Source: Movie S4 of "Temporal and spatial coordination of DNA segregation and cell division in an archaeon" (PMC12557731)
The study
The authors use live imaging, immunofluorescence, genetics and simulations in Sulfolobus acidocaldarius to ask how DNA segregation and cell division are coordinated. Division in this archaeon uses a ring built from CdvA and the ESCRT-III proteins CdvB, CdvB1 and CdvB2.

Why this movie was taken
It is one of three example movies (S3–S5) of live cells expressing CdvAΔE3B, an HA-tagged, truncated CdvA that lacks the CdvB-binding E3B domain and is made from an arabinose-inducible plasmid. The caption gives the membrane (CellMask Deep Red) in grey and DNA in cyan; in the first and last frames mainly a blue signal is visible. The DNA dye is SYBR Safe in the paper's wildtype live imaging and is presumably the same here. It is a small single-panel crop. Cells were imaged at 75 °C under a soft Gelrite pad, by the methods every 15 s for up to 2.5 h. The file has 600 frames. No clock is visible; the white scale bar has no printed length.

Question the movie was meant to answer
How do the position, shape and movement of the DNA, and the shape of the cell, behave over time in a cell expressing CdvAΔE3B?

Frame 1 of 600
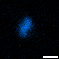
The subject is a Sulfolobus acidocaldarius cell, an acid- and heat-loving archaeon, with its genome stained, presumably by SYBR Safe. In normal division, known from other work, CdvA first forms a ring at mid-cell. Its E3B region recruits the ESCRT-III protein CdvB, and CdvB1 and CdvB2 then join. This assembled ring is a prerequisite for DNA segregation. Vps4 later disassembles the CdvB polymer, the proteasome degrades the released CdvB, and the CdvB1/CdvB2 ring constricts [PMC12909875]. In wildtype cells the DNA goes from one diffuse mass to two partly separated ones before furrowing, and compacts as the furrow starts [PMC7372223].

CdvAΔE3B lacks the CdvB-binding region, so it probably interferes with native CdvA and weakens the link from the CdvA platform to ESCRT-III. The experiment therefore asks whether DNA can still divide into two stable masses, along a fixed axis, when ring assembly is disturbed.

At the start, the genome has not resolved into two nucleoids. The DNA dye marks one continuous, elongated mass, brightest through its middle, with no gap where a division plane might lie. This could be a diffuse pre-division genome, or two genomes lying too close together to resolve. The file carries no membrane signal, so neither the cell outline nor any furrow can be judged, and no ring protein is labelled.

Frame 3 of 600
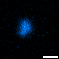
The genome is still one undivided mass, but it changes shape quickly. It stays elongated at first, then in the last step becomes about a sixth shorter along its long axis and brighter through its centre, with no gap opening to mark two nucleoids. A real compaction, as DNA-packing proteins draw the chromosome together, would concentrate the dye like this. But the same look would come from an elongated nucleoid tipping toward the viewer, since its DNA would then overlap along the line of sight, or from a small focus change. One step cannot separate these.

Either way, the DNA is probably mobile rather than held rigidly along one axis. That cannot be pinned on CdvAΔE3B, because in the authors' wildtype movies the unsegregated genome also shifts about inside the cell before it splits. With no membrane shown here, it is unknown whether the cell itself turned or changed shape.

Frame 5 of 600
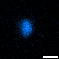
The genome remains a single mass and keeps rearranging without separating. The bright centre noted earlier persists while the outline changes around it: the DNA signal spreads into a rounder patch, then gathers again into an elongated mass whose long axis has swung away from its earlier tilt. The area grows by about a tenth and then shrinks back. This back-and-forth argues against the start of steady chromosome compaction, which should tighten the DNA progressively, and fits a loose nucleoid shifting or turning inside the cell.

In the last step the dense DNA lies to one side, with a fainter haze beside it. That haze may be less condensed chromosome or DNA out of focus, and it is too weak and brief to count as a second nucleoid. Thermal motion in the hot cytoplasm, or rotation of the whole cell under its soft pad, could produce these changes without any segregation machinery. With no visible membrane, the two cannot be separated, and nothing here yet shows an effect of CdvAΔE3B.

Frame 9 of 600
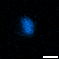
The genome is still one loose, undivided mass, changing shape around the same position with no lasting progress toward segregation. It briefly concentrates at its centre, lengthens and evens out, broadens toward the flank where the haze lay, then draws back into an elongated mass. Its long axis ends only modestly tilted from where it began, so the orientation wobbles rather than turning steadily one way. Reversible changes like these fit a flexible chromosome jostling inside a confining cell, though rocking of the whole cell could look similar.

The faint haze now lies beside the other end of the mass, on the same flank, which further weakens the idea of a second nucleoid. It may be loose DNA or, if the dye is SYBR Safe, perhaps RNA, which that dye also binds. The DNA's brief spread to that side suggests the cell has room there, but the membrane is still not visible to confirm it.

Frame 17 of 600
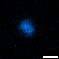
The genome stays in one piece, but reorients by larger steps than before. Its long axis swings in one direction over several frames, by about 30 degrees from slightly tilted to clearly diagonal, drops most of the way back in a single frame, and then becomes diagonal again, while the mass stays roughly in place. The short run of turning is therefore real but not sustained, as expected of random rotation. The nucleoid may be turning inside a fixed cell, or the whole cell may be rolling under its soft pad.

Just before the end, the DNA stretches into a slightly bent band, hollowed along one flank, with a fuller region toward each end. Two partly overlapping genomes could look like this, but so could one flexible chromosome curving along the cell's inner surface. No gap opens, and the DNA then draws into a shorter, brighter-centred mass, so the two-ended form does not last. Similar shortening reversed earlier, so this is not yet evidence of sustained compaction.

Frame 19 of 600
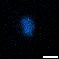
The genome loosens again instead of continuing to compact. The short, bright-centred mass lengthens over two steps into a larger, dimmer and more even one. A fixed amount of DNA spread over more area would lose its bright core this way, as would an elongated nucleoid tipping back into the image plane, or a focus change. The shortening seen just before was therefore not the start of sustained compaction.

The long axis also swings back from diagonal toward upright, so the earlier run of turning in one direction has at least partly reversed. This favours random reorientation over a driven rotation, whether of the nucleoid or of the whole cell.

The shallow hollow along one flank returns, with DNA on either side of it, but the dye stays continuous across that level. A bent, flexible chromosome explains this as well as two overlapping genomes, so segregation is still not shown.

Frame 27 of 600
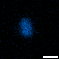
The genome keeps changing shape as one connected mass, and again drifts toward a two-lobed form without splitting. From the loose, upright shape it rounds up, then lengthens with its DNA densest toward one end. It next shows two fuller ends joined by a slightly narrower, still bright middle. The DNA then rounds up, and stretches diagonally into its most two-lobed form so far, with a notch on one flank and a shallow hollow on the other. Even there the signal at the waist is less than a tenth below the lobes, and one frame later the waist has filled in.

Two genomes lying close together, or one chromosome with a fold, could both look like this. If two sister genomes are present, they are not being held apart. Whenever the mass is clearly elongated here, its axis stays between upright and diagonal, which fits rocking more than free tumbling. Whether cell shape limits it is unknown, because the membrane is not shown.

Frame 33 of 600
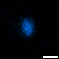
The genome rounds up and then lengthens again, still as one undivided mass. From its loose upright form, its DNA first gathers toward one end, then draws into a short mass with a bright centre. It stays roughly round for about three frames, spreading toward the flank where the haze lay, before narrowing into an upright oval close to its starting axis. The rounded phase is not simply compaction: its bright core fades while the mass is still round. Nor would end-on tipping of a rigid, elongated nucleoid easily explain a round mass that is also dim, so a deformable chromosome probably contributes, although focus drift remains possible.

The flank hollow disappears and does not clearly return here, so it is not a lasting boundary between two sister genomes. The return to a near-upright axis again suggests rocking or loose confinement, but without a visible membrane neither this nor any CdvAΔE3B effect can be tested.

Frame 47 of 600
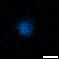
The genome leans into a diagonal and stays elongated through most of this interval, then abruptly rounds up, still as one mass. The DNA tilts away from upright, with its dense part shifting between the middle and one end, and becomes most stretched just before the end. There it has a broad, diffuse end and a narrower, denser one, but continuous DNA joins them, so this is not two separated nucleoids.

In the last step the mass shortens by about a fifth and turns nearly round, and its centre shifts toward the flank where the haze once lay. Its outline covers less area than in the frame before and its centre is somewhat brighter, while the total dye signal hardly changes. The chromosome has therefore not simply spread out: either it gathered along its length, or an elongated nucleoid tipped partly toward the viewer. The slow lean followed by sudden rounding fits a loosely held, mobile genome, though no membrane is shown to tell whether the cell moved with it.

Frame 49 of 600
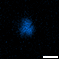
The rounded genome does not hold its shape: over two steps it gains a denser centre, then lengthens into an upright mass, still in one piece. Its centre also moves back from the flank where the haze once lay, so the displacement just seen was temporary. The total DNA signal changes by only a few percent through the rounding and the recovery, so the same DNA is being rearranged or seen from a new angle. A loose chromosome gathering and stretching, or a cell rolling briefly and returning, would both do this.

At the end, the genome is broader toward one end, with a small notch on the flank opposite the former haze. DNA remains continuous beside the notch, which appears in only one frame, so it could be a fold or image noise and does not mark two separated nucleoids. The return toward upright again favours rocking over sustained rotation, but the membrane is not shown and what confines the DNA is unknown.

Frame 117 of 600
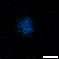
The genome stays one undivided mass over this longer stretch, and no stable second nucleoid appears. Its DNA first concentrates toward one end, then spreads more evenly and lengthens near upright. Midway to the end it is stretched and dim, with a slightly denser far end and DNA still continuous along its length. It then gathers into a rounder mass with a bright centre and tilts the other way, before finishing broad and dim. The persistence of these reversible changes fits a loose chromosome still jostling, with no steady compaction or separation into sister genomes.

The total DNA signal falls by about a quarter, gradually and without real recovery. Cells in a sister movie fade in a similar way, so dye bleaching or loss probably accounts for most of the dimming, rather than DNA spreading or leaving focus. A cell not yet ready to segregate could behave this way without any CdvAΔE3B effect, and the membrane is not shown to tell whether the cell rocks too.

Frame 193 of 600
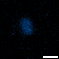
The genome remains one loose, undivided mass, with neither lasting compaction nor separation into sister nucleoids. Early on, its DNA is fuller toward both ends with a hollow along one flank, but the densest signal bridges the middle, the opposite of a gap at a division plane. The DNA then gathers toward one end, evens out into a rounder mass, and spreads along a diagonal before returning to a broad, near-upright oval. Its axis rocks by roughly 15 degrees about a near-upright direction, which fits a deformable chromosome jostling inside a confining cell, though cell rocking could contribute. The dimmer signal late in the interval may reflect bleaching, spreading or focus drift.

Around the dense DNA lies a much fainter haze that, averaged over many frames, is nearly round and about 1.5 scale-bar lengths across, while the dense mass is clearly oval. The haze may be dye in the rest of the cell, which would make this a round cell with a nucleoid filling only part of it. Blur from the moving DNA could also contribute, so the outline is only a hint in a movie without a membrane signal.

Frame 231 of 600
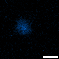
The genome becomes rounder and mostly stays that way, still without separating. It begins as a near-upright oval. A patchy, slightly two-tiered form follows, but DNA bridges both levels and the pattern does not persist. From mid-interval the DNA spreads sideways with frayed edges, briefly denser and wider toward one end, then regains a bright centre. Its long axis is now so short that its direction becomes nearly random, unlike the rocking about upright seen before. The area it covers is not lastingly larger, so the genome has changed proportion rather than expanded. A chromosome gathering along its length would do this, and so would an elongated nucleoid or a rolling cell seen more end-on. Sister genomes compacting for division should instead become tighter and more distinct.

The mass ends displaced toward the flank where haze lay, by about a quarter of its own width. This jump is quick, so slow drift of the field does not explain it. The DNA may have moved inside the cell, or the cell itself may have moved. With no membrane shown, these cannot be separated or linked to CdvAΔE3B.

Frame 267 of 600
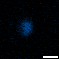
The genome alternates between rounded and elongated forms, still as one mass, so the rounder form in my last note was not a settled state. The DNA stretches near upright, fuller at one end, gathers into a rounder mass, then lengthens along a diagonal tilted the opposite way before rounding up again. DNA bridges the middle throughout, so no sister nucleoids have separated.

An elongated nucleoid swinging through an end-on view should look brightest when roundest. Here the brightness does not follow the shape in that way: one of the brightest forms is clearly elongated, and some round ones are no brighter than their neighbours. Tumbling of a rigid nucleoid alone therefore does not explain the sequence, and a deformable chromosome probably contributes, although noise is large in this dimming signal.

The genome also moves back from the flank where haze lay, so its earlier shift was temporary. With the membrane not shown, neither cell rolling nor a CdvAΔE3B effect can be tested.

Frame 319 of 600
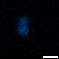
The genome spends most of this interval elongated, still as one mass, and again makes no progress toward two nucleoids. From its rounded, bright form, the DNA lengthens into a slight diagonal, briefly broadens, then narrows to upright. It leans diagonally again, spreads wide at one end, and finishes near upright with that end still fuller. Patchy density suggests two tiers at times, but DNA bridges them and the pattern shifts, so it marks no division plane. Once elongated, the mass keeps its long axis within about 10 degrees of a slight diagonal for long runs, in contrast to the nearly random axis of the rounder phase before.

Brightness still does not rise and fall with roundness, so simple end-on tumbling cannot account for every change; a deforming chromosome or focus drift probably contributes.

In the last step the whole mass moves toward the flank where haze lay, by about a fifth of its width within a few frames. Similar displacements reversed earlier, so this may be another excursion inside the cell. Movement of the cell itself is equally possible, as the membrane is not shown.

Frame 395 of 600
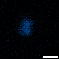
The genome holds one diagonal lean for much of this interval, then broadens and returns near upright, still as a single mass. After the upright start, its DNA shortens and tilts, and the same lean persists, varying by only about 10 degrees, while the denser region shifts between the middle and the ends. Earlier the mass could reorient within a few frames, so this persistence points to a preferred orientation, perhaps set by the cell's shape or attachment, rather than free tumbling. For long stretches the mass is also bent, with its ends curving toward the flank where haze lay, as a flexible chromosome lying along one side of a round cell would be.

The mass also moves unevenly back from that flank, so its last displacement was temporary too. At the end, DNA is densest along the opposite flank, in two patches joined by only slightly dimmer dye. Similar patterns dissolved earlier, so these are not resolved sister nucleoids. The genome has not segregated, but without a membrane signal or ring marker, failed division cannot be told from a cell not yet dividing.

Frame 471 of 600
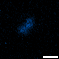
The genome takes on a lasting new form: a longer, narrower diagonal band, about twice as long as wide by the end, where earlier it was only a third to a half longer than wide. From its broad upright shape the DNA narrows into this band and, despite brief widening and shortening, keeps its lean within a few degrees. This strengthens the case for a preferred axis, probably set by cell shape or attachment. The band is often bent, hollow on one flank with faint haze on that side, so it probably lies as an arc along one side of a larger, round cell.

In the final step the DNA shows two lobes of unequal brightness with a weaker waist. Two sister genomes beginning to resolve would look like this, but so would one chromosome folded or bent at its middle. The signal at the waist is only about 6% below the lobes, no deeper than in earlier passing two-lobed forms. In the authors' wildtype movies, segregating genomes leave a gap where most of the signal is lost. Segregation is therefore not shown, and whether the cell is furrowing is unknown, as the membrane is not shown.

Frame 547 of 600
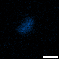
The genome stays a single bent band, and the two lobes seen in my last note come and go without separating. The DNA first evens out along a continuous diagonal, then curves with a hollow along one flank. Around here it shows its weakest waist of the movie, about a fifth below the lobes, but for only a frame at a time, and averaged over a few frames the dip is less than a tenth. It straightens into a narrower band, gathers dimly around its middle, and ends as a broad oval whose centre is filled with DNA. Sister genomes being pulled apart should keep and deepen the waist, so a single flexible chromosome folding and unfolding explains these forms better, although two unresolved copies could lie end to end.

The diagonal lean, in contrast, holds within about 5 degrees while the outline bends, narrows and widens. The hollow keeps to one side, and faint haze extends further on that side than on the other. The DNA therefore probably curves along one side of the cell, which would give it a stable axis. Without a membrane or ring signal, neither this cause nor any CdvAΔE3B effect can be assigned.

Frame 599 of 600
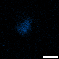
The genome ends the movie as it began, as one mass that has not resolved into two sister nucleoids. From the broad oval, its DNA stretches into a bent band, fuller at one end and narrower in the middle, then refills into an even oval. It gathers briefly toward one end, smooths out, and finishes shorter, patchier and dimmer. That graininess is probably noise in a weak signal rather than the chromosome breaking up.

The diagonal lean survives these changes, varying by only about 5 degrees, and the band still curves toward the same flank. This supports a lasting preferred axis late in the movie, probably set by cell shape or attachment.

Throughout the movie the DNA bends, gathers and recoils but never holds two lobes or steadily compacts. The authors' captions for two sister movies describe CdvAΔE3B cells as arrested in a mobile DNA phase, with no progression to segregation or division. This cell's DNA fits that description. On its own, though, with no membrane or ring signal, the movie cannot tell an arrest from a cell that was not entering division.

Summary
In dividing *Sulfolobus*, CdvA forms a mid-cell ring that recruits CdvB through its E3B region, and CdvB1/CdvB2 join. This ring is a prerequisite for DNA segregation; Vps4 and the proteasome then remove CdvB and the CdvB1/CdvB2 ring constricts [PMC12909875]. This is known from other work; no ring protein is labelled here. CdvAΔE3B probably weakens the link from platform to ESCRT-III.

In this cell, the DNA stays one connected mass in all 600 frames. Early on (frames 1–49) it rocks between upright and diagonal, rounding and lengthening within a few frames. It is roundest, with a nearly random axis, at about 201–250. It jumps sideways near 230 and 317, returning both times. From about 276 it holds a lean for long runs, and from about 401 it is a narrower, often bent band, about twice as long as wide near 450–525, whose axis varies by only about 5 degrees. The signal falls by about 40% over the first 200 frames, then levels off, probably mostly dye bleaching or loss. All frames are distinct, and 600 frames at 15 s would fill the stated 2.5 h, so one frame is probably about 15 s.

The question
The movie answers partly. The DNA keeps changing shape and position but never holds two masses. Its deepest waist (near 503) loses about a fifth of the signal, for single frames only. In the two wildtype movies, the waist loses well over half its signal and stays open. In one of them, the DNA goes from first two lobes to separated daughters in about 50 frames. The mutant DNA is thus mobile and unsegregated for much longer, as the authors' captions for two sister movies say (arrested in a mobile DNA phase). Cell shape is not answered, because this file has no membrane signal; a faint, nearly round haze around the DNA only hints at a round cell. In one sister movie with a membrane, the cell stays round while DNA shifts inside it. An arrest caused by CdvAΔE3B cannot be shown from this cell alone, which may simply not have been dividing.

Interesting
First, the DNA changes late from a rocking oval to a narrow, bent band with a stable axis (401–599), still without splitting. Two sister movies of the same mutant show rounder DNA without such a lasting axis. Confidence in the change is high; the cause is a guess. The chromosome might be attached, or cell shape might confine it. Tracking DNA axis and membrane together in many cells would test it.

Second, the late band is hollow on one side, and the haze extends further on that side, so the DNA probably curves along one side of the cell. Confidence is moderate to low, because blur could add to the haze. The same cell with a membrane channel, imaged in three dimensions, would test it.

Third, passing two-lobed forms (25, 471, 503) refill within a frame or so. They could be one folded chromosome or two sister genomes failing to stay apart. Confidence that they do not last is high, but low in either cause. Labelling replication origins and measuring DNA content, with uninduced controls, would separate these.

